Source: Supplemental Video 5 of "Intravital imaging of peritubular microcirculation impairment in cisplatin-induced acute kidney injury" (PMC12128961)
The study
The authors use video-rate laser scanning confocal microscopy on the exposed left kidney of living, anaesthetised male C57BL/6N mice to film and measure blood flow in the peritubular capillaries, the small vessels around the kidney tubules, in a cisplatin model of acute kidney injury (20 mg/kg, intraperitoneal).

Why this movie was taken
It maps which capillaries are being used by red blood cells. Donor erythrocytes labelled with DiD (red, "DiD-RBC") were injected into the tail vein. The method projects maximum red signal over 30 s, so red appears to be cumulative: it marks where labelled cells have been, not only where they are now. Green is not defined in the legend; it is probably tubule autofluorescence. Five panels: PBS control (top left), then 24 h (top middle), 48 h (bottom left), 72 h (bottom middle) and 96 h (bottom right) after cisplatin. The printed clock runs from 0 to 29 s. No scale bar is printed.

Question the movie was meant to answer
How does the capillary network reached by labelled red cells within about 30 s compare between control and the times after cisplatin, and where in the field do any differences lie?

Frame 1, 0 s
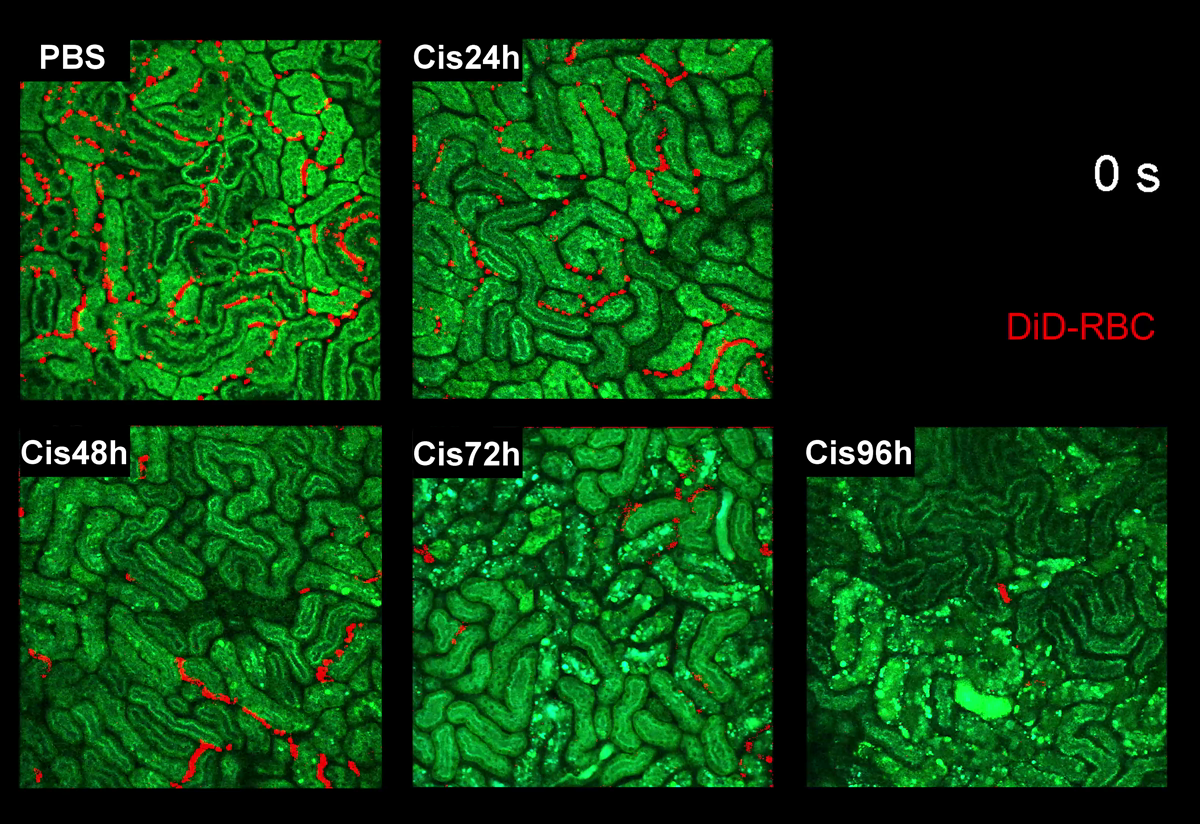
In the superficial cortex of these living kidneys, red cells pass through peritubular capillaries, the mesh that normally receives blood from efferent arterioles, oxygenates the tubules and carries away the water and solute they reabsorb. Proximal tubule cells, known from other work to take up cisplatin through organic cation transporters, work hard and depend on that oxygen. DiD marks only the donor fraction of erythrocytes, so an unmarked capillary may still carry plasma or unlabelled cells. As the projection accumulates, it will test how much of the mesh labelled cells reach within half a minute.

At the start, the control kidney already carries many labelled cells, strung like beads along the narrow spaces between tubules, many of which have open lumens. The 24 h kidney has the same beaded pattern over about half as much capillary length. By 48 h labelled cells occupy a few vessels, some as continuous streaks; at 72 h they are sparse, and at 96 h nearly absent. Tubules at 72 and 96 h contain bright globules, and one at 96 h is filled with bright material, probably injured cells, debris or casts, beside tubules that keep their outlines.

This opening map, which may already pool a fraction of a second, suggests fewer labelled cells entering later, but cannot yet separate slow flow, blocked vessels or differences in circulating label.

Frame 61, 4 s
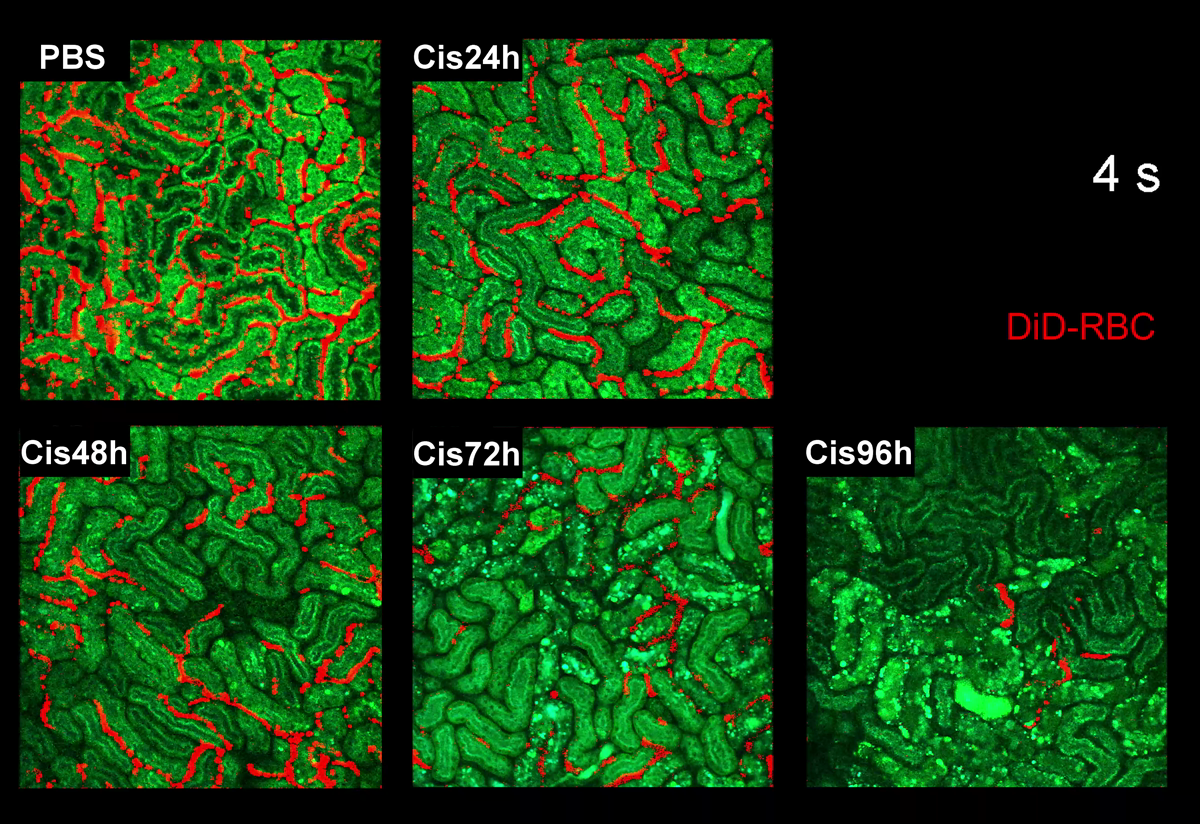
Moving red cells are now tracing out the capillary mesh. In the control kidney, beads between the tubules join into continuous paths within about 2 s and outline most tubules by 4 s, as expected if cells follow one another in quick succession through many parallel vessels. The 24 h kidney also lays down long, connected paths, though more capillaries remain unmarked.

At 48 h, labelled cells reach branch after branch in patches, so the sparse opening map understated that network's reach. At 72 h they add short, often beaded branches, leaving wide gaps. At 96 h they lengthen the first marked vessel and leave a few separate short segments, some beside globule-bearing tubules near the cast-like one and some between tubules with preserved outlines; this growth shows that some cells there still move.

The gaps do not simply follow visible tubule damage: at 72 and 96 h, many capillaries beside tubules with preserved outlines are also unmarked. Upstream arteriolar constriction or capillary plugging could probably produce this, but slow flow or fewer circulating labelled cells could too.

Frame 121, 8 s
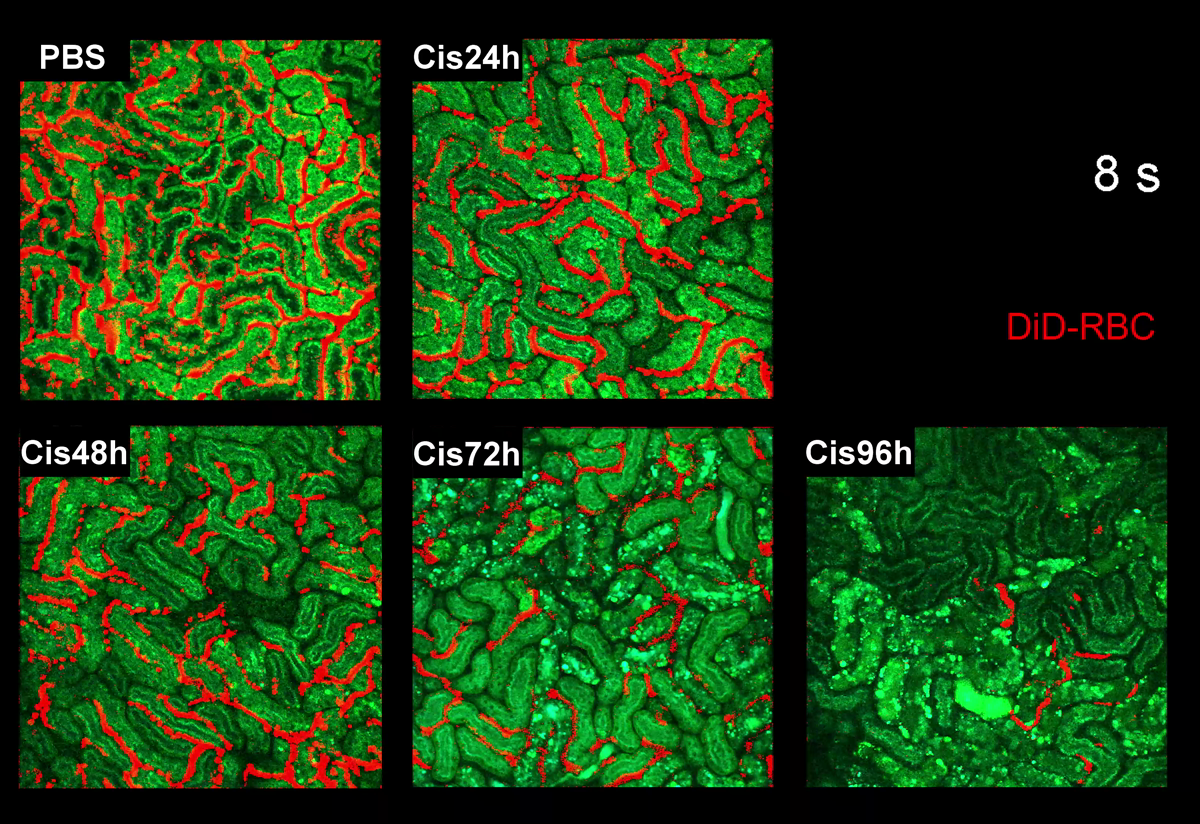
Red cells are now entering capillaries they had not reached earlier, so some gaps came from infrequent passage rather than complete blockage. The control network grows least for its size, lengthening by about a sixth and otherwise thickening, as expected when labelled cells repeatedly use vessels already traced. At 24 h, cells join separate segments and add branches, lengthening the map by about a quarter.

At 48 h the map lengthens by nearly half. Dotted tracks appear along the sides of long tubules within about a second, and some then become more continuous. Each dotted track is probably one or a few cells caught at successive positions, with later cells filling the spaces. These capillaries are open but lightly used by labelled cells.

At 72 h, cells newly outline several well-preserved tubules, so some of the vessels I noted as unmarked there were conducting after all; the remaining gaps lie beside both preserved and globule-filled tubules. At 96 h, cells extend one thin route and mark a few isolated segments, leaving most capillaries unreached beside both damaged and preserved tubules. Reduced inflow or plugging remains possible.

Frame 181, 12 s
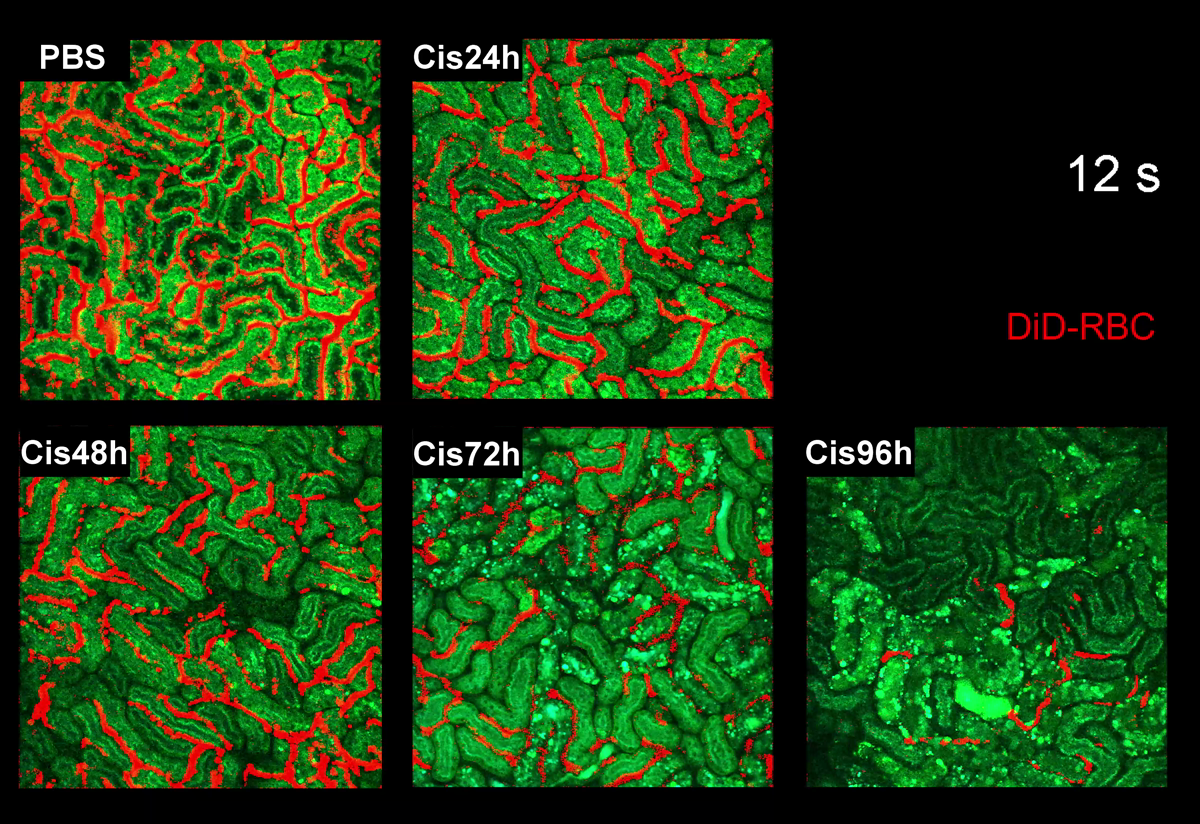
The control network is nearing its plateau: red cells keep retracing established capillaries and lengthen the map by only about 4%, so most routes that labelled cells use here were found within seconds. The 24 h network still lengthens by about 9%, as cells add branches between the long paths already drawn; its gaps are closing more slowly than the control's did.

At 48 h, passage remains intermittent. Between 11 and 12 s, cells lay down an almost continuous streak beside a tubule in a previously sparse stretch, probably as a closely spaced group entering a vessel that had been open but lacked labelled cells. The 72 h network adds short branches, lengthening by about a tenth.

At 96 h, cells extend a side branch by 9 s, then trace a dotted route below the cast-like tubule from about 10 s; by 12 s other short segments appear beside globule-filled tubules on both sides of it. Some capillaries next to badly injured tubules therefore still conduct, arguing against local tubule damage alone closing them. Most of the mesh remains unreached, including around preserved tubules, which fits weak or uneven inflow, though scattered plugs or scarce label remain possible.

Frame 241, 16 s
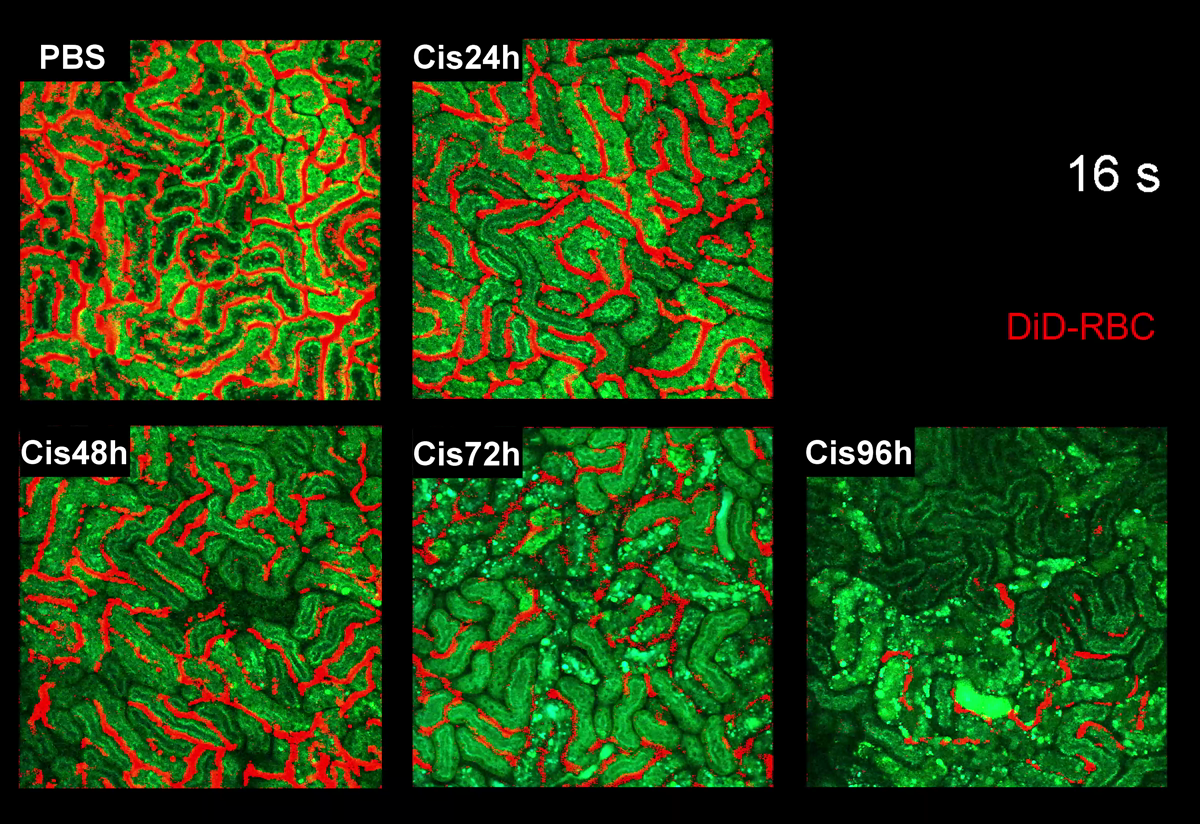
Red cells have largely finished mapping the control, while the injured networks are still being discovered, most of all at 96 h. At 24 h, cells mostly retrace known routes but add a fresh loop beside a tubule at 13 s, so its lightly used capillaries are not yet exhausted. At 48 h, a short path lengthens into a continuous streak beside a tubule between about 13 and 14 s, another sign of intermittent cell supply. At 72 h, cells keep adding short branches, lengthening the map by about a tenth.

At 96 h the marked length grows by a third, its fastest sustained gain so far. The short segment beside globule-filled tubules extends down their flank by 13 s, by 14 s cells trace the edge of the cast-like tubule, and by 15 s they curve around a better-preserved tubule farther on. The capillaries around the most injured cluster are thus among those in use, while a large, continuous territory of dim tubules with preserved outlines stays almost unreached. Such a gap could come from weak inflow through a shared arteriole, but constriction along its own capillaries could also do it: after ischaemia in rats, pericytes narrow peritubular capillaries while the arterioles are unaffected (PMC8947765). The movie shows neither, and scarce label could contribute.

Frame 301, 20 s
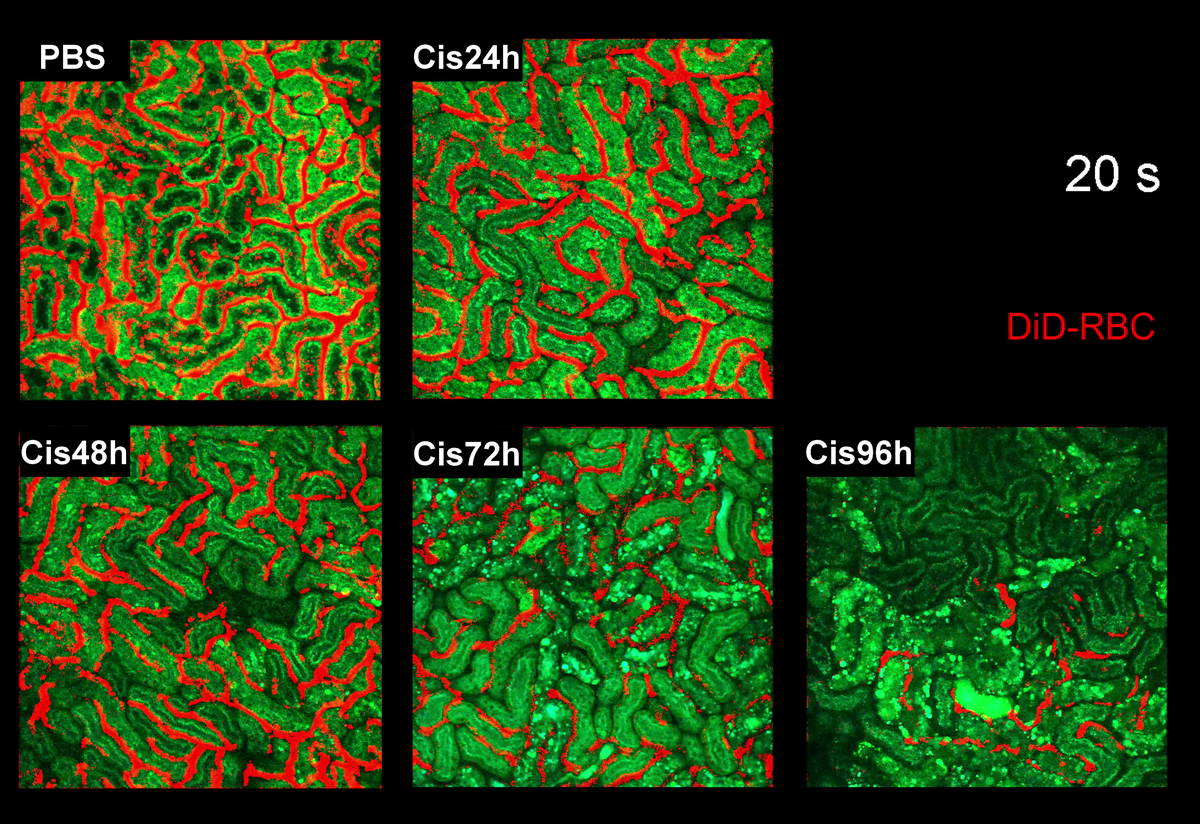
Red cells have almost stopped finding new capillaries in the control, but not in the injured kidneys. At 24 h, cells extend a route between tubules near the edge of the field. At 48 h they add several paths, the longest at about 20 s, when they link a previously isolated group of tubules to the rest of the map. At 72 h, additions have almost ceased. The control is flattening out at a far larger coverage than the others, so the 72 and 96 h kidneys are not simply tracing its mesh a few seconds behind.

At 96 h, cells extend the dotted route below the cast-like tubule, from about 17 s, toward a segment farther along. Its spaced dots suggest single cells passing through a rarely used vessel. These new tracks arise near routes already in use, while the dim preserved territory stays almost empty. Scarce label spread by even flow should probably have scattered a few tracks there too, so this favours uneven supply, whether set upstream or by resistance within the territory, although the counts are small and plasma flow remains unseen.

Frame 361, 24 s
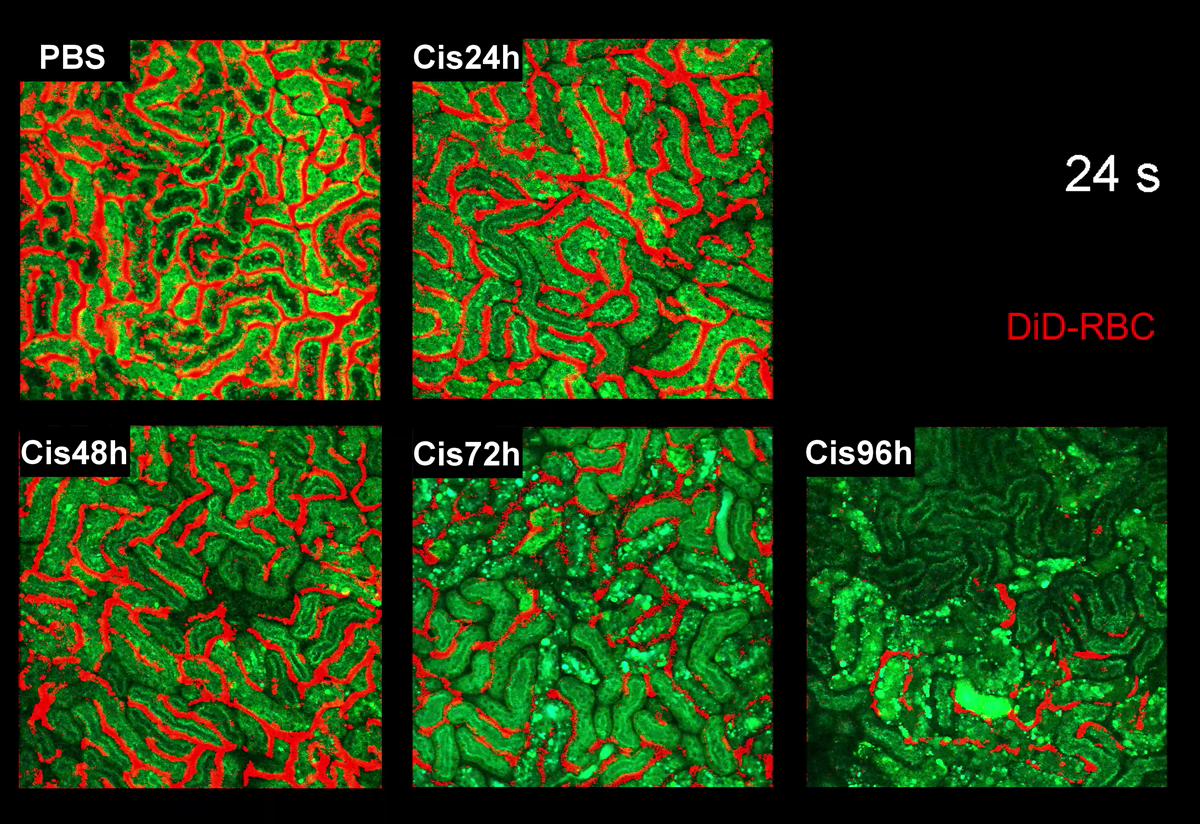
Red cells still reach rarely used capillaries in all four cisplatin kidneys, while the control only repeats known routes. At 24 h, cells curve around an oval tubule between about 21 and 23 s. At 48 h they enter a vessel beside the dark central gap at about 22 s. At 72 h, a short, nearly continuous path appears at about 23 s beside well-preserved tubules near the edge of the field. Those vessels were open but had shown no labelled cell for over 20 s, so the tail of infrequently used capillaries is longer after cisplatin than in the control.

At 96 h, the track on the flank of the globule-filled tubule beside the cast-like one advances step by step from 20 to 22 s, only about two to three cell diameters each second. Elsewhere cells often mark a path many cell diameters long within a second, so this is probably a cell or short train creeping through a poorly driven or narrowed vessel. Slow flow is therefore part of the picture here. The dim preserved territory gains almost nothing, which again favours uneven supply, by upstream resistance or by plugs or constriction within it.

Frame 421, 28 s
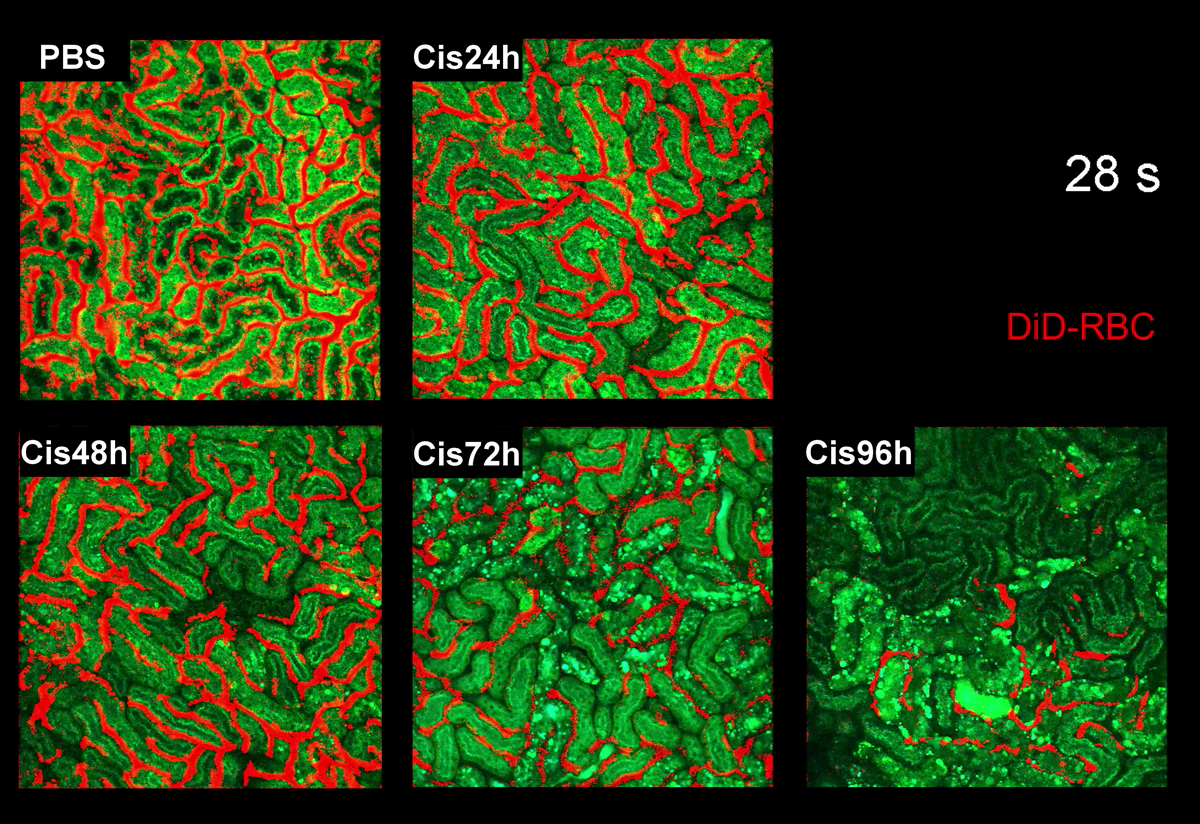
A few labelled cells at 96 h are now seen creeping. Between 24 and 27 s a track lengthens from the end of the cast-like tubule toward the first marked vessel, by only about two cell diameters each second, so this capillary is open but its flow is very slow. A separate short segment starts at about 26 s and grows to 28 s near globule-bearing tubules, well away from the cast-like tubule, so a rarely used vessel remote from the main cluster also conducts. The large, dim territory of preserved tubules remains almost empty. The control only repeats known routes, and 24 h and 72 h gain little, but at 48 h cells enter one more long vessel beside a tubule at 25 s and a shorter one by 28 s.

Over this half-minute, labelled cells reach most of the control mesh, less at 24 h, a patchy but still extensive network at 48 h, discontinuous routes at 72 h and only scattered segments at 96 h. The 96 h loss extends well beyond visibly injured tubules, fitting reduced or uneven supply, probably from constriction or plugging, upstream or in the capillaries themselves. With one field per time, and label dose and plasma flow unseen, the movie cannot separate these causes.

